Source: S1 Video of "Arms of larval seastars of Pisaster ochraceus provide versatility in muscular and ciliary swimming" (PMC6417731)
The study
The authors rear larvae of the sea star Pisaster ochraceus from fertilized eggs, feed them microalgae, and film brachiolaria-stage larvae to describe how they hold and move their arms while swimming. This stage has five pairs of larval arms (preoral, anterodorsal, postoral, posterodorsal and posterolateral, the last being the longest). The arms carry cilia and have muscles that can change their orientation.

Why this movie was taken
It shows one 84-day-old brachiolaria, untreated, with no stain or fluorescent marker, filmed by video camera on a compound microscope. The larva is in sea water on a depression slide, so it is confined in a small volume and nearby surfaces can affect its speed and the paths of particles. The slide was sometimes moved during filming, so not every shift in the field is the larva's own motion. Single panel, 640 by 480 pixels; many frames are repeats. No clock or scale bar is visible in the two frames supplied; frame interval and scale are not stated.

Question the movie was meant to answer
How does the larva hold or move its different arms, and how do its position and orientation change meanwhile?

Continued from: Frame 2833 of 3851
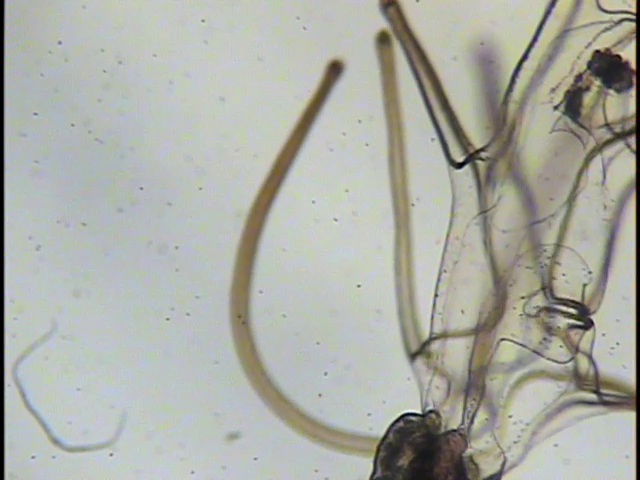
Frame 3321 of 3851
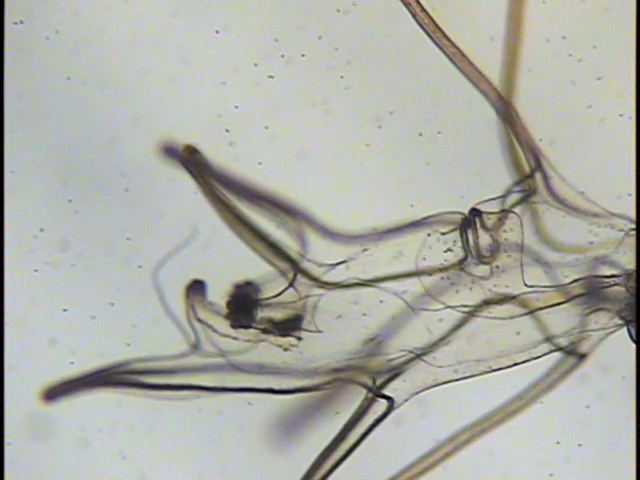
The larva keeps turning counterclockwise by roughly another 115 degrees, but its turn nearly stalls midway and then surges: it covers only about 14 degrees in one stretch and about 43 in the next of equal length. Measured against the fibre, it pivots about its posterior trunk with little forward advance, so the probable excess ciliary thrust on the fold-bearing side still fits.

The rear arms move most. The hooked one sweeps back out of view, then swings forward again along the inner flank, base first with its tip trailing. Over nearly the same period, a blurred arm, probably its partner, swings forward on the fold-bearing side. They rotate in opposite directions, which neither the turn's drag nor one circulating current explains, so a joint muscular stroke is likely. The stall coincides with this double stroke. The surge begins as the inner arm straightens forward and continues as it sweeps back, base first, bending into a hook. Spread arms may brake the turn and folding them may release it, though weaker or reversed ciliary beat could also cause the stall.

The inner flank's anterior arms ride with the trunk. Beside the folds, the darker arm finally swings forward while its paler neighbour lags, showing independent control or unequal stiffness.

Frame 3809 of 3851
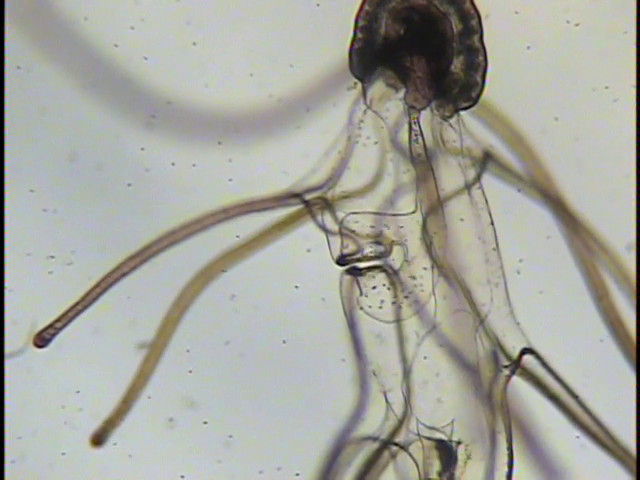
The larva makes two double strokes of its rear arms, and each coincides with a near halt in turning. Early on, both rear arms swing forward, one on each flank; the trunk turns by only a few degrees and drifts slightly rudiment-first past the fibre. The arms then leave view, the turn resumes and is fastest midway, and the arms reappear spread behind the rudiment. In all the trunk turns counterclockwise by roughly 90 degrees.

Late on, both rear arms arch forward again, rotating in opposite directions. Turning fades almost to nothing and, while the fibre and debris stay fixed, the whole body shifts rudiment-first by about half the rudiment's width. Neither turning drag nor one circulating current explains the opposed sweeps, so joint muscular action is likely. Arms pushing water forward would make the body recoil and could stop the turn. Reversed ciliary beat is an alternative: backing up would itself drag arms forward. However, the inner flank's next arm opens outward instead, so drag alone fits poorly.

Beside the folds, the paler arm swings forward, back and forward again, while its darker neighbour broadly rides with the trunk, strengthening the case for separate control.

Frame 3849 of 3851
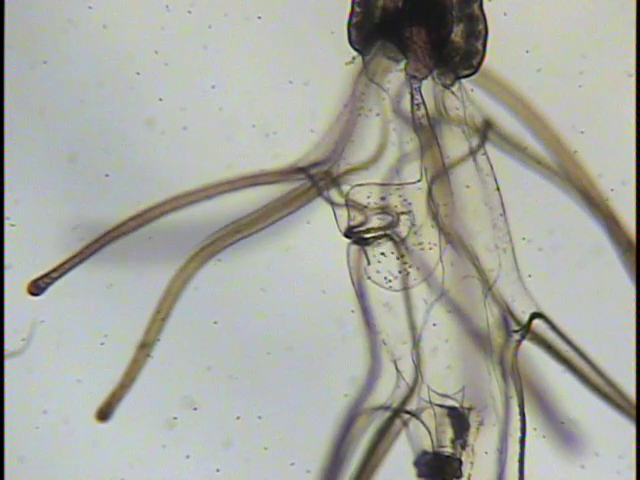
The larva keeps backing up while its turn nearly stops. Beside a fixed fibre, the body shifts rudiment-first by about another quarter of the rudiment's width, with only about 2 degrees of counterclockwise rotation, so the usual forward swimming is still overridden.

The blurred rear arm on the fold-bearing side continues its forward stroke: its base swings roughly 35 degrees toward the trunk, while the outer part trails behind. Drag from backing should push the tip forward, so muscle at the base remains the better explanation. This one-sided stroke could push the body backward and oppose the turn, though reversed ciliary beat is also possible.

The inner rear arm has stopped swinging forward: it straightens slightly but keeps nearly the same angle to the trunk. The two rear arms are therefore no longer stroking together. Beside the folds, the darker arm opens by about 6 degrees while its paler neighbour holds its angle. The movie ends with selective, probably muscular arm movements superimposed on ciliary swimming.

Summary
The brachiolaria carries a looped ciliated band on a transparent body and on long arms without rods. Cilia probably drive its travel, while muscles, elasticity and drag shape the arms. No time scale is given and many frames repeat, so times are frame numbers. From frame 1 to about 3809 the larva turned counterclockwise through about three and three-quarter full turns, almost always with the same fold-bearing flank, probably its oral side, outward and with slight apparent rolls. The turn was uneven, nearly stalling around 85–170, 3090–3150, 3360–3440 and after about 3760. Against fixed fibres or debris, it advanced anterior-first in arcs (about 593, 937–1121, 2153–2345) or pivoted with little advance (about 2833–3321). Uneven ciliary thrust fits, but cilia were not resolved. The rear arms stroked forward and back repeatedly: the inner one at about 130–260, 1464–1697, 2066–2206, 2661–2892 and 3046–3240, and both together forward around 3046–3150, 3350–3450 and 3606–3809. Several more anterior arms mostly rode with the trunk. By 3809–3849 the larva backed up, rudiment-first, and its turn nearly stopped.

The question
The movie answers this partly. It clearly shows that arms do not move as one frame. Several anterior arms hold curved postures relative to the trunk (689–937, 3321), while the rear arms, probably posterolateral, sweep widely, base first, forward alongside the trunk and back to trail. They can move separately (1609–1697, 2177, 2600–2833) or swing forward together (about 3100, 3400, 3750). The two long arms beside the folds also cross, close and open independently (2153, 2833, 3809). Meanwhile the larva circles counterclockwise, advances or pivots, and finally backs up (3809–3849). Its turning nearly stops during the late double forward strokes. Base movements against the turn favour muscle, but roll, recoil, local flow and slide contact remain possible. Arm identities, depth, true speed and many paths out of view stay uncertain.

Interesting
1. The rear arms repeatedly swing base first while the shaft lags, forward and back, leaving a hook with the tip forward on most visible returns. This could mean that muscle is concentrated near the base and the shaft is compliant. Moderate confidence. Test with phalloidin staining along the arms, and with filming before and after reversible muscle relaxation while the cilia keep beating.

2. Forward strokes of both rear arms coincided with near-stalls in turning: about 14 degrees over 3046–3151, then 43 over 3172–3277 as the inner arm straightened and swept back; under 2 degrees over 3361–3424, then 17 over 3487–3550; and almost none after about 3760, with backing. A one-arm stroke (1464–1697) changed turning only slightly, and around 1163–1184 turning was slowest with arms trailing. Arms might brake or push the body, but ciliary reversal could also explain stalls and backing. Moderate confidence in the coincidence, low in the cause. Test with high-speed imaging of cilia and tracer particles in a deeper chamber.

3. Small particles appear gathered in a rounded outline beside the ciliated folds, more densely in frame 3849 than in 2177. This may be the oral cavity or pharynx collecting food during swimming, although debris at another depth could look alike. Low confidence. Test by feeding fluorescent algae and imaging optical sections.

